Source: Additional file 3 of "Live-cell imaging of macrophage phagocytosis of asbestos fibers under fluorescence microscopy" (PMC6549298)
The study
The authors coat asbestos fibers with a fluorescent probe (a peptide from the asbestos-binding bacterial protein H-NS, carried on dye-labeled streptavidin), add them to cultured RAW 264.7 mouse macrophages, and follow living cells to see how they handle fibers of different lengths, and how their survival and division compare with those of unexposed cells.

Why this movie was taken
It is part of the long-term monitoring of individual cells after fibers were added (continuous imaging is described with 50 µg/mL Cy3-labeled fibers; amosite asbestos unless otherwise noted). Single panel: phase contrast (grey) overlaid with fluorescence (red, labeled asbestos). The cells carry no marker for nuclei, membrane or actin. One image every 5 min at 37 °C and 5% CO2; the 19 frames run from 07:29:59 to 08:59:59 on the printed clock (h:min:sec), whose zero is not stated explicitly. Scale bar 10 µm.

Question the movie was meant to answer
What happens over time to a macrophage that carries asbestos fibers, and do the fibers' length and position affect whether and how it divides?

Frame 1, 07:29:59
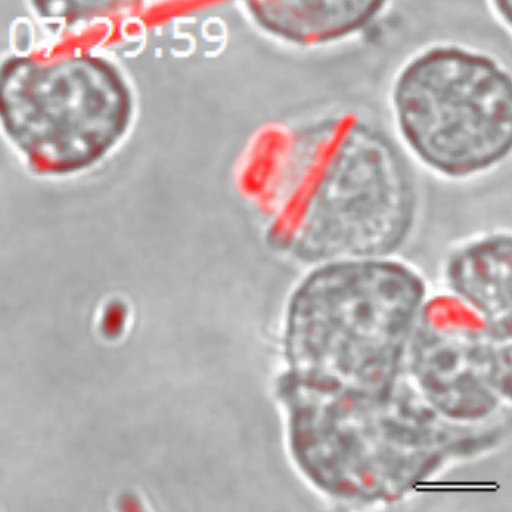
These are RAW 264.7 macrophages, phagocytes that normally bind particles at their surface, push actin-driven membrane around them and pass the closed phagosome to lysosomes for digestion. Amosite defeats the last step because the mineral cannot be degraded, and a fiber as long as the cell may never be fully enclosed, a state called frustrated phagocytosis. A retained rod could also obstruct mitosis, by hindering the spindle or lying across the plane where the cleavage furrow must close. The experiment follows single cells to see whether fiber length and position change survival or division.

The central macrophage carries a heavy load: one labeled fiber or tight bundle, about 18 µm long in projection, runs nearly edge to edge across a cell of similar width. A second, compact labeled mass sits at its flank. This is probably a shorter fiber or bundle, with a core about 8 µm long, blurred because the cell holds it outside the focal plane. The overlay cannot show whether membrane encloses the long fiber, though the tips reach the cell margin. This cell is granular with a faint outline, unlike its darker-rimmed neighbors, so it may be flatter, injured or preparing to divide; one frame cannot say. No furrow or condensed chromosomes are evident. Neighbors hold mainly small labeled spots, probably short fibers or shed probe in endosomes, though one carries a larger lump and another touches a much longer bundle. A short fiber nearby remains uncollected.

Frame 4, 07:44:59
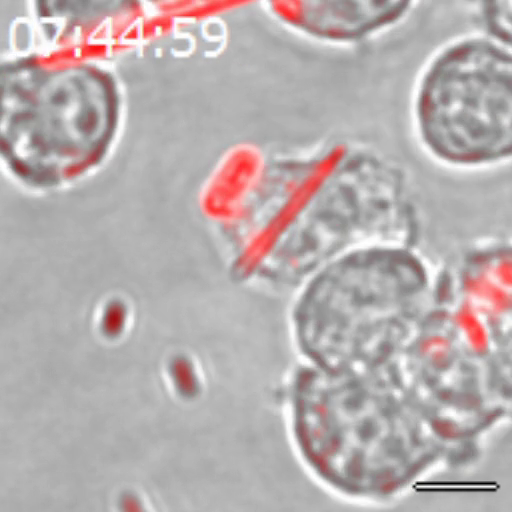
The central macrophage carries its fibers as one rigid load. The long fiber and flank mass swing together about 20° one way by 07:39:59, then roughly 30° back by 07:44:59, so both are probably held by the same cell body or cortex. A fiber reaching both margins could act as a lever when the cell rolls.

The cell's mechanics then change. It is smooth and nearly circular at 07:39:59, but five minutes later it has lengthened across the fiber, with an uneven margin and coarser, darker contents. That smooth rounded stage makes the "flatter" reading in my first note less likely. Rounding then elongation would suit mitosis, with the fiber lying across the long axis, but renewed spreading, cortical stress or crowding by the advancing neighbor below fits too. No furrow or separated chromosomes are visible.

The clustered neighbors remodel their contacts and redistribute labeled material, while one loose short fiber stays put and another drifts in uncollected.

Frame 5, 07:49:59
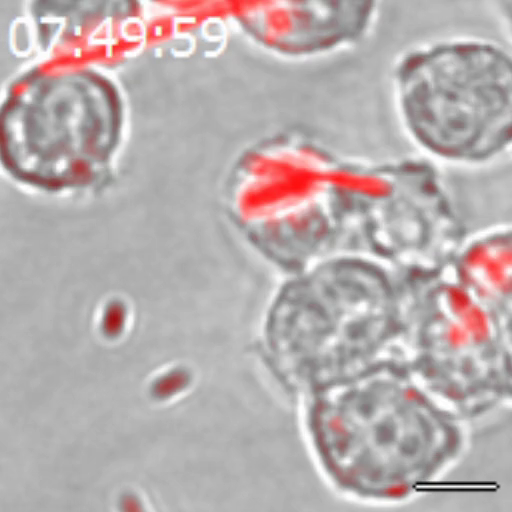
The central macrophage now looks as if it is dividing, with the long fiber caught across the cleavage plane. The elongated body of the last frame has become two lobes with a pale, narrowed zone between them. In other mammalian cells, an actomyosin ring closes a furrow within minutes, so this speed fits cytokinesis. Because I see no segregating chromosomes, squeezing by the neighbor below or a two-lobed reshaping remains possible.

The fiber has swung about 60° to lie nearly along the axis joining the lobes, bridging the waist, while the compact mass stays in one lobe and turns only about half as far. They therefore do not form a single rigid load, as I suggested earlier. Probably cortical flow and lobe separation dragged the fiber around. A rod that cannot be cut may now obstruct abscission, and the compact mass would go to one daughter.

The loose fibers remain uncollected; one merely turns in place.

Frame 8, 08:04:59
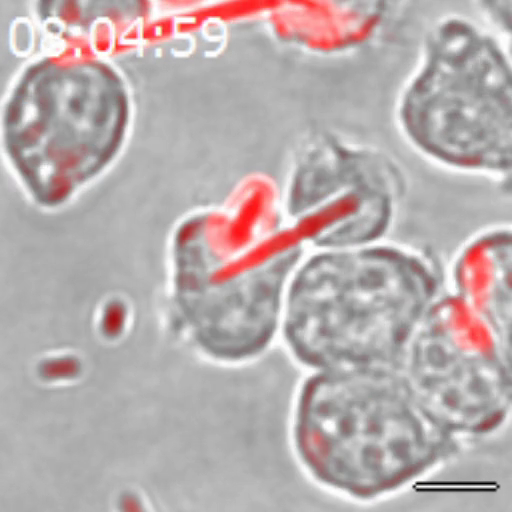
The macrophage has almost certainly divided, yet its two daughters remain skewered on the same fiber. The waist sharpens by 07:54:59, and by 08:04:59 two rounded bodies are separated by a bright gap crossed by the rod. This weakens the squeezing and two-lobed alternatives, although chromosomes were never resolved. The furrow could apparently ingress around the fiber, so the rod did not stop cleavage. Whether a membrane sleeve or cytoplasmic bridge persists along it, leaving abscission incomplete, cannot be seen.

The fiber and the axis joining the daughters turn together by about 40°, so both daughters probably grip it, and it may tether them like a strut. The outcome is asymmetric: the larger daughter keeps the compact mass, which bulges from its flank, while the smaller sends up a pointed protrusion, perhaps resuming spreading.

One loose fiber wanders over 10 µm while turning, as expected if it is unattached; no cell has captured it.

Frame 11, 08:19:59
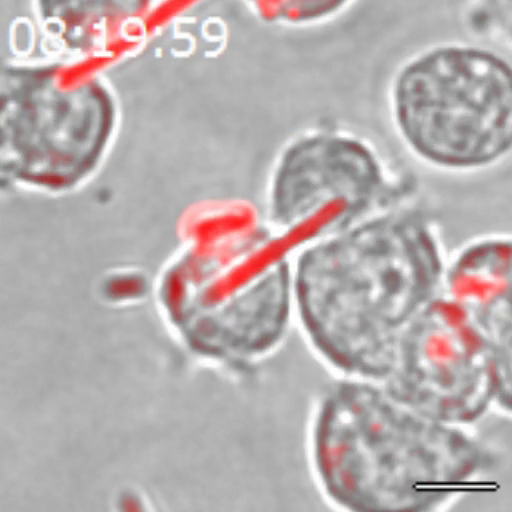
The larger daughter has probably resumed phagocytosis even though it is still pinned to its sister. By 08:09:59 its angular margin meets one of the loose short fibers; by 08:14:59 a dense labeled rod lies inside the outline at that spot, and it is still there at 08:19:59. This would be the first capture seen in the movie, with actin-driven membrane probably wrapping a fiber short enough to enclose. Overlay cannot prove a sealed phagosome, and five-minute sampling leaves fiber identity slightly uncertain. Another short fiber now lies just outside the same cell.

The long fiber is not being resolved: its share in each daughter is nearly unchanged across the gap, so neither sister is winning it, and incomplete abscission or a shared grip both remain possible. The compact mass rotates roughly 50° while the rod turns only slightly, supporting separate attachments.

The smaller daughter's protrusion had retracted by 08:09:59, so spreading was not sustained; a ragged edge now appears on its far side, beside the crowding neighbor.

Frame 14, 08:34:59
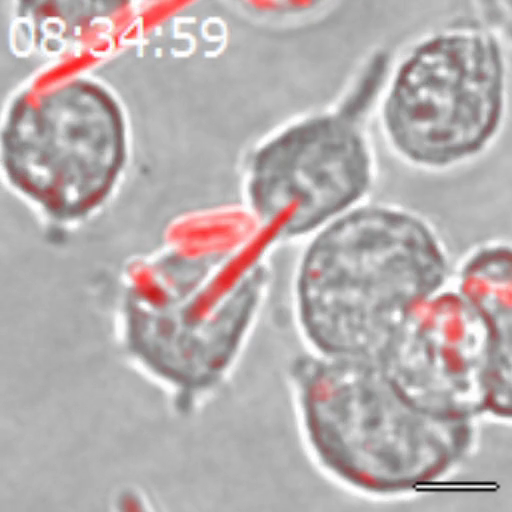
The two daughters are now polarizing and pulling apart, and the contest over the long fiber has probably tipped. Their centers move from about 18 to 22 µm apart, the gap between them and the crowding neighbor opens, and the rod swings some 20°, mostly between 08:24:59 and 08:29:59. Its tip retreats toward the near side of the smaller daughter while the larger keeps about as much as before, so my earlier "neither sister is winning" no longer holds. Sliding out would suit a loose grip or an open sleeve around the rod, but a cytoplasmic bridge alongside it cannot be excluded.

Each daughter extends away from its sister: the larger draws out a point by 08:29:59, which then shortens, and the smaller extends a slender process about 8 µm long. This is probably actin-driven migration supplying the pull.

The larger daughter also appears to collect the short fiber outside it. That fiber disappears by 08:24:59 as labeled material brightens at the adjacent margin, although full enclosure remains unproven.

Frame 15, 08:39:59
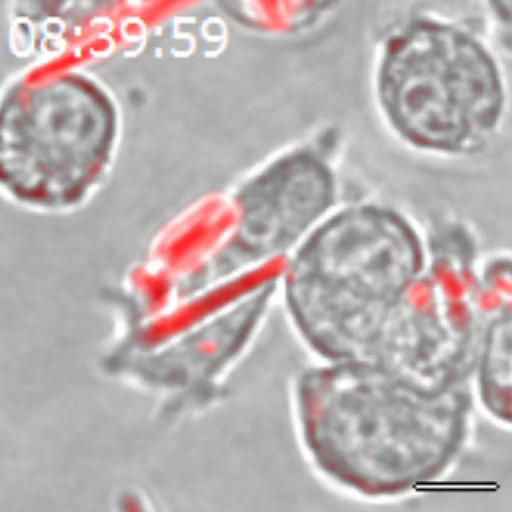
The smaller daughter has probably lost its grip on the long fiber, and the larger one now holds most of it. The rod shifts about 6 µm into the larger daughter and swings some 20°, so one end lies near that cell's far margin while the other leaves the smaller daughter's body and touches the crowding neighbor. A loose grip or open sleeve explains this best; a fine bridge between the sisters could still persist.

The separation I described at 08:34:59 was not sustained: the smaller daughter retracts its slender process to a stub, elongates and slides back alongside the compact mass and rod. Recoil of a remaining link, loss of front adhesion or pushing by the neighbor could each do this. The border between the sisters is now hard to trace, so the rod may lie along their interface. The larger daughter extends several ragged protrusions on its outer side, probably actin-driven spreading. Round profiles in the smaller daughter could be a re-formed nucleus or vacuoles.

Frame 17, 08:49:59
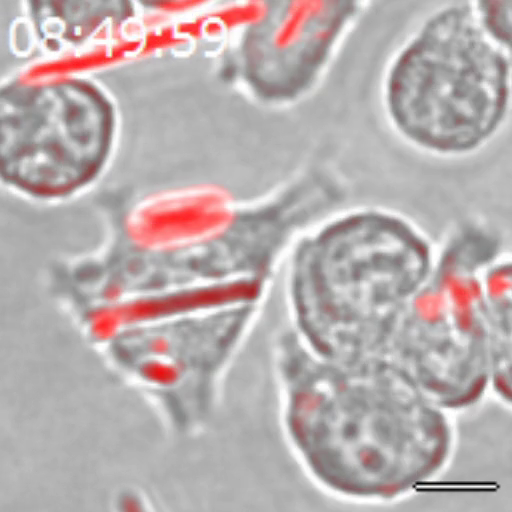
The two daughters have spread back against each other and may be reuniting, with the long fiber now a strut between them. By 08:49:59 they share a broad, flat body on both sides of the rod. The notch still present at its neighbor-side tip at 08:44:59 has become one straight margin. Cytokinesis may be regressing into a binucleate cell. In other cells, fibers about 20 µm long bridged the daughters, the constriction was gradually lost and binucleate cells formed (PMC4910772), and asbestos-exposed cells can lose their cytoplasmic bridge in the same way (PMC5355243). Two closely pressed sisters would look similar without a membrane or nuclear marker. My claim that the larger daughter had won the rod now looks premature.

Flattening, faded round profiles and long processes in several directions suggest renewed adhesion and actin-driven spreading, so the load is not visibly lethal. As the body draws off the crowding neighbor, the rod turns about 15–20° over the whole interval, whereas the compact mass turns about 25–30°, nearly all after 08:44:59. The two attachments still move separately.

A dense labeled spot stands out across the rod from the mass. Fainter label was already on that side at 08:39:59 and 08:44:59 and no free fiber lay nearby, so this is more likely one of the short fibers collected earlier, shifting or tipping into view, than a new capture.

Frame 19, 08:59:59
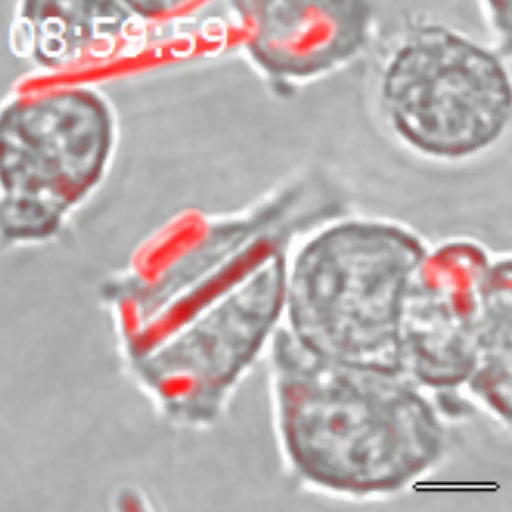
The sisters now behave as one mechanical unit, which favors regression of cytokinesis into a single, probably binucleate macrophage. The broad body gathers into a compact oval, shortening most of its processes, and both sides of the fiber move together with no notch reopening. Nuclei remain unresolved, so two tightly pressed daughters still cannot be excluded. If they have fused, the fiber did not block furrowing but may have prevented the final cut.

Actomyosin contraction, perhaps with pressure from the neighbor moving back against it, probably turns the load. The rod swings about 25°, nearly all after 08:54:59, and the compact mass turns by about the same amount over the same minutes, unlike its earlier independent turning. The mass also draws about 2 µm closer to the rod, so the two are not locked together but probably share one contracting cortex. The label clustered at the rod's end now resolves into a distinct short fiber at the margin, and the dense spot stays on the opposite side.

Neighbors sharpen their mutual borders, and one bulges around its labeled material. The movie ends with the loaded body still motile.

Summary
RAW 264.7 macrophages engulf particles with actin-driven membrane, but they cannot digest amosite, and a fiber as long as the cell may never be fully enclosed. At 07:29:59 the central macrophage carries a rod, about 20 µm long when it lies flat, and a separate compact mass, probably a second fiber or bundle about 8 µm long held outside the focal plane. The cell is rounded at 07:39:59, elongates by 07:44:59 and is two-lobed at 07:49:59, as the rod swings to bridge the waist. By 08:04:59 two bodies, almost certainly daughters, are separated by a gap that the rod crosses. The larger daughter keeps the compact mass and probably captures short fibers between 08:09:59 and 08:24:59. The daughters pull apart until 08:34:59, then come back together by 08:39:59 as the rod shifts toward the larger one. By 08:49:59 they spread as one broad body, and at 08:59:59 that body contracts as a unit, turning rod and mass together by about 25°. Failed abscission followed by regression probably explains this, but nuclei and membranes were unlabeled.

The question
The movie answers partly. A heavily loaded macrophage survives these 90 minutes, moves and very probably starts division, so a long fiber did not prevent furrowing (07:49:59 to 08:04:59). The fiber's position mattered in a plausible way: it spanned the cleavage plane and linked both daughters (08:04:59 to 08:34:59), and the apparent reunion (08:49:59 to 08:59:59) suggests that it blocked the final cut. The shorter, compact mass went to one daughter without bridging the gap. In a human cancer cell line, nanotube fibers of about 5 µm likewise passed to one daughter, whereas some of about 20 µm stayed in the contractile ring and gave binucleate cells, as earlier work reported for long crocidolite (PMC4910772). Binucleation here is inferred, not seen. One cell, with no fiber-free division for comparison, cannot establish an effect of length or show that the fiber caused the failure.

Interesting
1. The rod lay across the cell before division but turned about 60° within five minutes, to lie along the axis joining the daughters by 07:49:59. Cortical flow or lobe separation may turn long fibers into the bridging position. I am fairly sure of the rotation, not its cause. Labeling actin, myosin and tubulin, with faster imaging and mild myosin inhibition during cytokinesis, would test this.

2. The larger daughter probably captured short fibers while still sharing the rod (08:09:59 to 08:24:59), so an unresolved long fiber may not exhaust phagocytic capacity. Confidence is moderate, because overlay cannot prove enclosure. A membrane marker, a surface-only quench of the probe and a lysosomal dye would show whether the fibers were internalized.

3. Neighboring macrophages contact one much longer bundle, over 30 µm, perhaps a shared frustrated phagocytosis that tethers cells together. One neighbor touches its near end throughout, and a second is seen at the far end once that enters view (08:49:59 to 08:59:59); active grip is a guess. Actin and phagocytic-receptor imaging at the contacts, with fibers sorted by length, would test it.

